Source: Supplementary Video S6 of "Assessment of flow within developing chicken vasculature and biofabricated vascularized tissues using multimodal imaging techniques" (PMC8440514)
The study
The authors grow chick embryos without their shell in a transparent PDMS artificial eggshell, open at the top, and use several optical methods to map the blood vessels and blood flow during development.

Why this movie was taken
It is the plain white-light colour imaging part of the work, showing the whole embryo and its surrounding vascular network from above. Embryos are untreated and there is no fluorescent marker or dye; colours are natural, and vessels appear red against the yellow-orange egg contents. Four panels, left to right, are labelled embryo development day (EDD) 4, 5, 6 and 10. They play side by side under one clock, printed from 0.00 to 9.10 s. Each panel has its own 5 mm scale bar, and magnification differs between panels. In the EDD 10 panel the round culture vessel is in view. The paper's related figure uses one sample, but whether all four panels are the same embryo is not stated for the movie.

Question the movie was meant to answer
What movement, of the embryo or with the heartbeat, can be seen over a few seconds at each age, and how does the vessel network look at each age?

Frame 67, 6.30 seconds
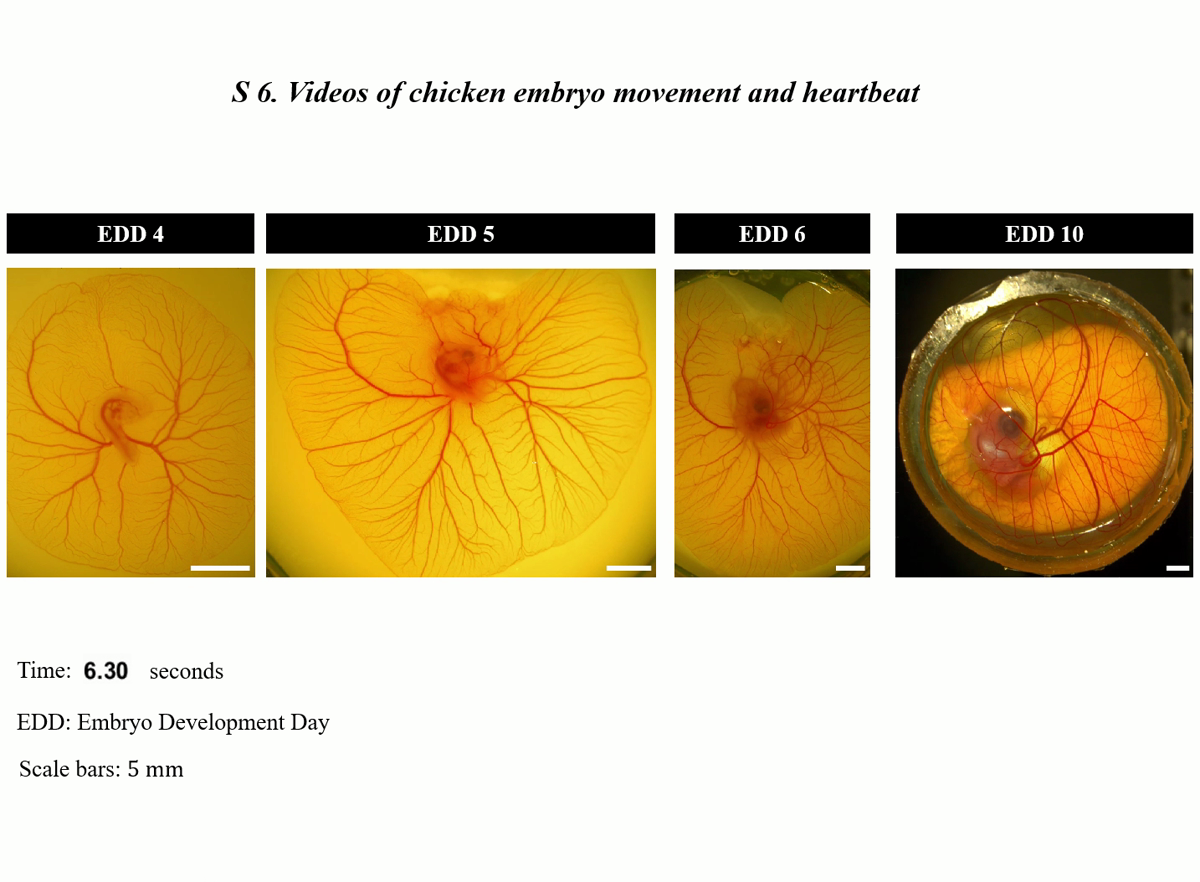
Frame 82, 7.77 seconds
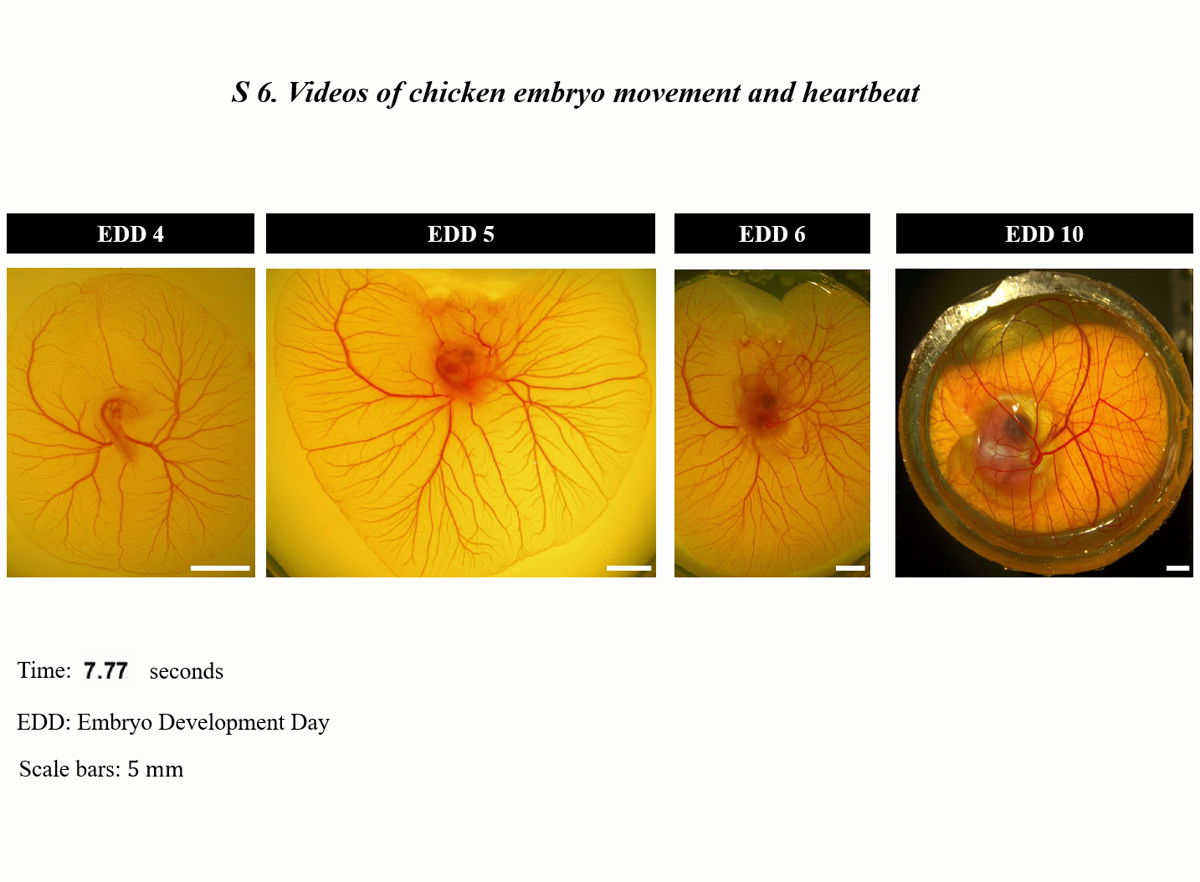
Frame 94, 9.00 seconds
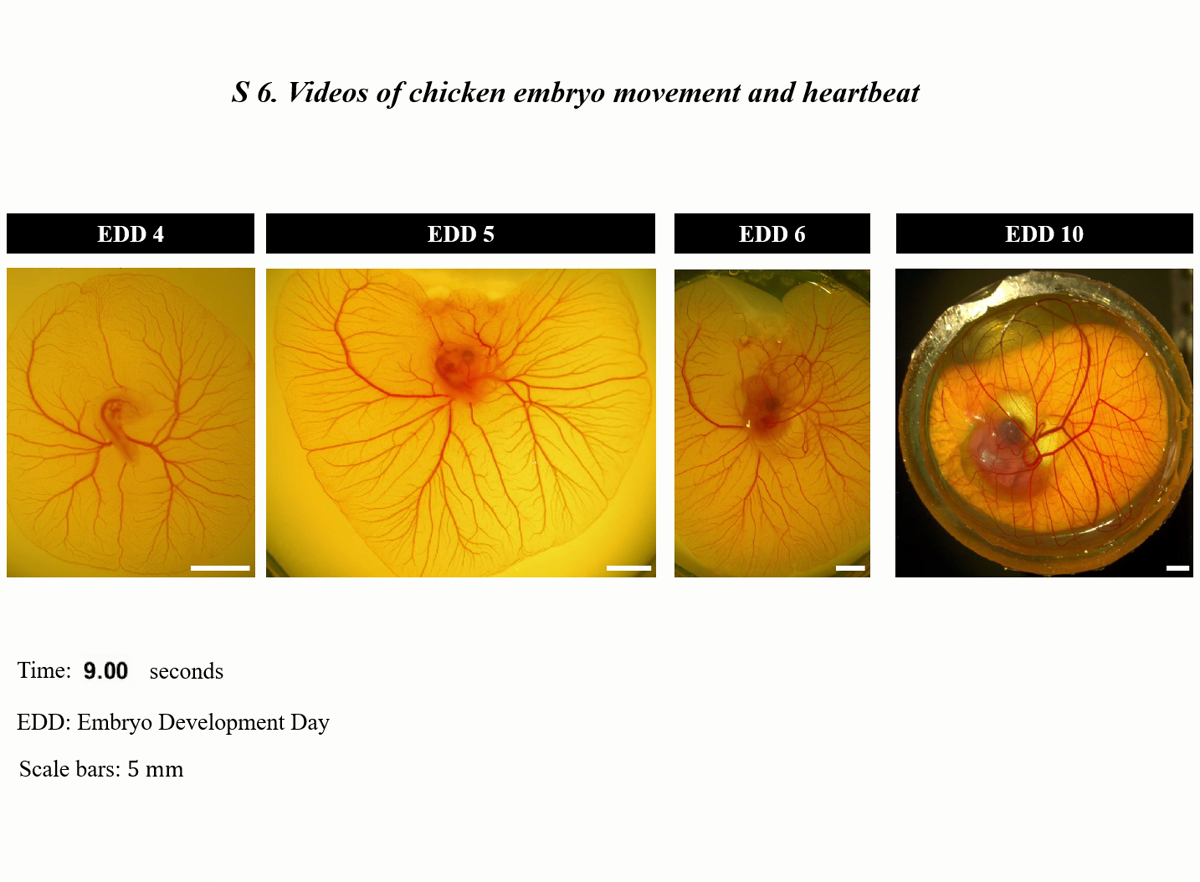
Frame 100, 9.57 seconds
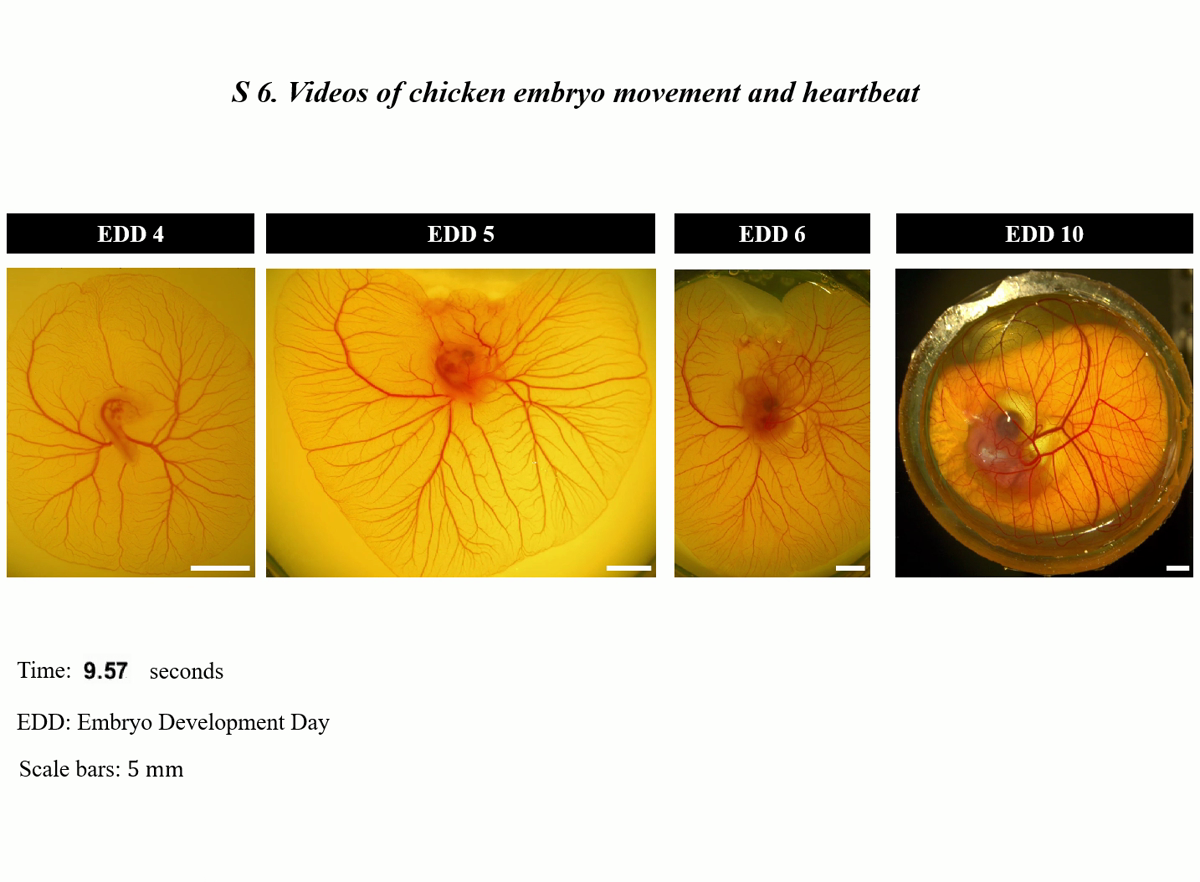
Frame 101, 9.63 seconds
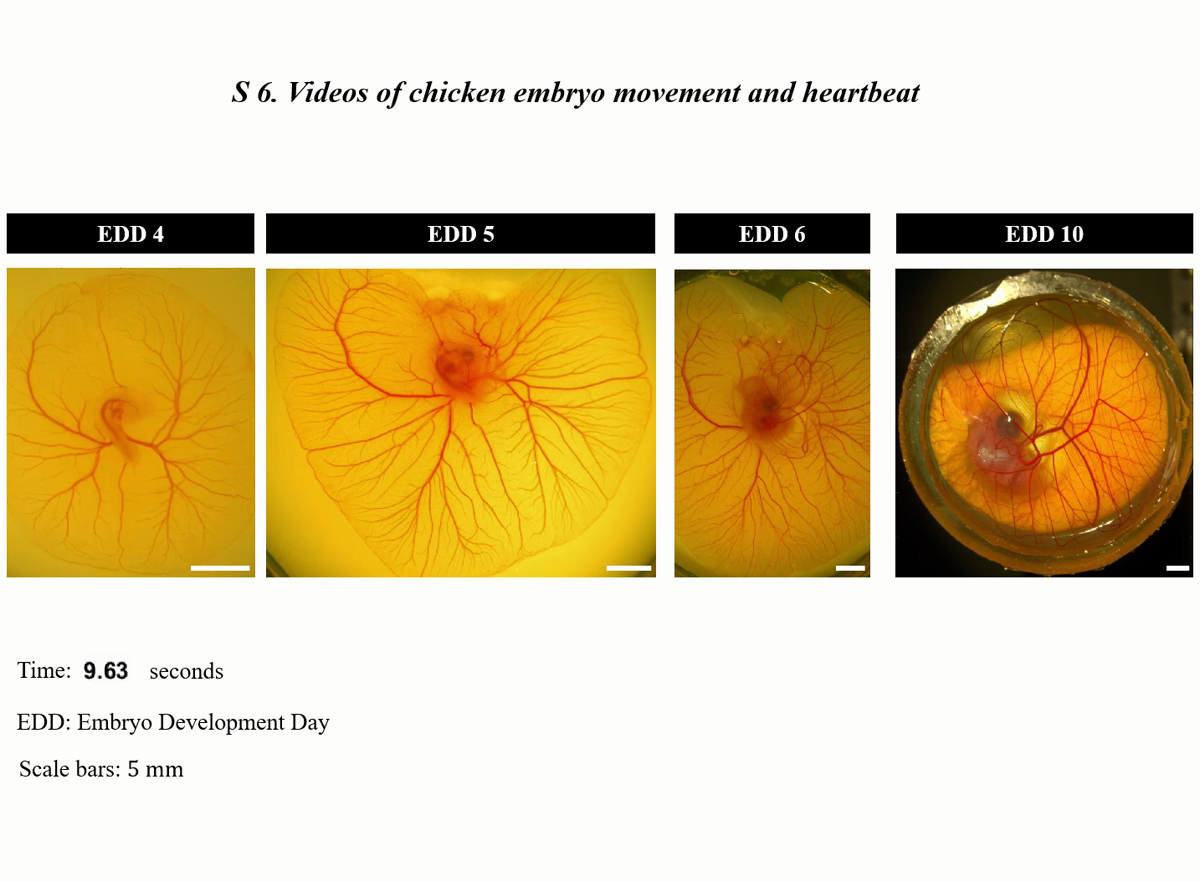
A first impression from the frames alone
Fluid spaces open in a repeated order around the EDD 10 embryo, as if a contraction travels around the amnion. The frames show the head-end crescent widening first (about 5.2-5.5 s and near 8.6 s), with the trunk pocket starting at about 5.4 and 8.2-8.4 s and becoming broad afterwards. The head then moves into the crescent as the far-side zone shrinks. After the third excursion another space opens between head and vessels (about 7.5 s). The amnion is known to be a nerve-free smooth-muscle sheet that contracts at this age. Inference: the spaces may reveal a wave with a preferred start and direction that circulates fluid, beyond a uniform squeeze. The order is clearest in only two excursions, and a rolling body could produce it passively.

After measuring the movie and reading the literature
Bulge circles around a ten-day chick embryo's sac
In a ten-second film of one ten-day chick embryo, the edge of what is probably its fluid sac bulges and draws back about every 3.2 seconds, and in all three cycles the bulge moved clockwise along the lower side that could be tracked; whether a contraction of the sac or a rolling embryo causes this was not tested.

What decides the cause could not be tested here: there is no embryo with its skeletal muscle paralysed, no marker on the membrane, and only three cycles of one embryo, since the second half of the movie is a replay.

What is seen is an ordered movement. By day ten a chick embryo floats in the amnion, a thin bag known to contract by itself, in birds about 25 times a minute. The clear crescent beyond the head begins to open before the pocket among the vessel trunks in three of three excursions, by about 0.14, 1.0 and 0.4 s; the first lag is within measuring error, so two of three are secure.

The outer edge of the sac shows it better. It swings every 3.2 s, about 19 times a minute. Over the lower arc that could be tracked, the greatest bulge moved clockwise in three of three cycles: at 60 degrees at frames 14, 46 and 77, at 150 degrees at frames 26, 55 and 88, and on to 210 degrees in two. Grouping peaks without regard to angle gave the same order (tau 0.93-0.94). The embryo's body looped clockwise as well. Surrounding vessels were still, and the three younger panels showed no loop.

Several measurements went the other way or did not help. A cruder brightness measure failed to reproduce the order. The inward stroke, where a contraction should show, was clearly ordered in one of two cycles. A rotation index over all directions was not significant against the stricter surrogate (p 0.11). A circle that shifts and changes size fits 89% of the edge motion, so a swinging sac is nearly enough; and the phase between body and bulge is ambiguous.

The best guess remains the amnion's own rhythmic contraction (65%), because the rate fits. A contraction truly travelling in the wall is less likely than not (30%). An embryo rolling by its own muscles is the main rival (30%). That the edge is amnion is itself inferred.

The passages and figures I opened in the paper (Figs 1, 2, 5; supplement by keyword) do not report it; movement at day ten is mentioned as an artefact. A speckle movie has bursts 3-4 s apart but no readable order. The nearest opened paper, PMC9574641, has the contraction and rate; what is left is the circling order in three cycles of one embryo. The key chick study of 2002 could not be read and may already describe it.

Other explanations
1. Skeletal movement of the embryo drives fluid and wall passively: ~30% as main driver. For: eye position alone fits 56% of crescent and 67% of between-space variance; eye plus body flow fits 67-82% of pocket, crescent, between, below-pocket and left-fringe signals; body loops the same way. Against: only 24% of pocket and 12% of far lobe from the eye; blocked cross-validation poor for far lobe and bottom (r 0.03-0.05); regular 3.2 s rhythm. Not excluded: no paralysed control.
2. Squeeze from one fixed site plus a tethered, swinging embryo giving apparent rotation: ~40% (shares the amnion driver). For: shift-plus-size fit 89%. Against: monotone bulge times over 120-165 deg in 3 of 3 cycles, though an orbiting sac gives that too.
3. Editing, camera or optical artefact: <3%. Still periphery; splice only at frame 104.
4. Chance: ~10% for crescent-pocket order, ~10% for the wall direction repeating over only three autocorrelated cycles. The rotating gap index over all sectors: p 0.11 with mode-phase surrogates, 0.006 with independent shifts.

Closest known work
Nearest opened: PMC9574641 (passages), a review stating that bird and reptile amnion contracts spontaneously and rhythmically, also when isolated, ~25/min in birds, citing Nechaeva & Turpaev 2002 on chick amnio-yolk sac (not openly found; not read). Same: tissue (if the edge is amnion) and rate range. Left as new, at most: the clockwise order of bulging in three cycles of one embryo; no direction or starting site is given in the passages read.
Also opened: PMC8548802 (avian embryo movement, no match for amnion); PMC3311583 (chick gizzard smooth muscle); PMC9574640 (no match). Not opened, abstract only: PMC8874353, PMC11903454 (travelling contraction waves in chick embryo gut): similar wave, other organ. Older non-open work may describe direction; not tested.

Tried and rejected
Second half as a repeat: it is a replay. Polar Fourier index of colour: weak and mixed (f=3: m=1 0.011 against 0.010; m=2 0.001 against 0.043). Lag correlations with the crescent: clean only for the pocket (+5 frames, r 0.70); far lobe r 0.36, bottom 0.48, left fringe 0.41. Predicting spaces from head and body: works for some, not others. Band-darkness version of the wall order did not reproduce it: tau 0.01-0.88, one slope slightly negative, only cycle 1 in the red channel at the original centre strong; clear fluid is bright and the wall dark, which may explain it, but this is a failed check. Retraction: ordered in 1 of 2 cycles. S8: no readable order. Scale bar not recovered, so sizes are in pixels.

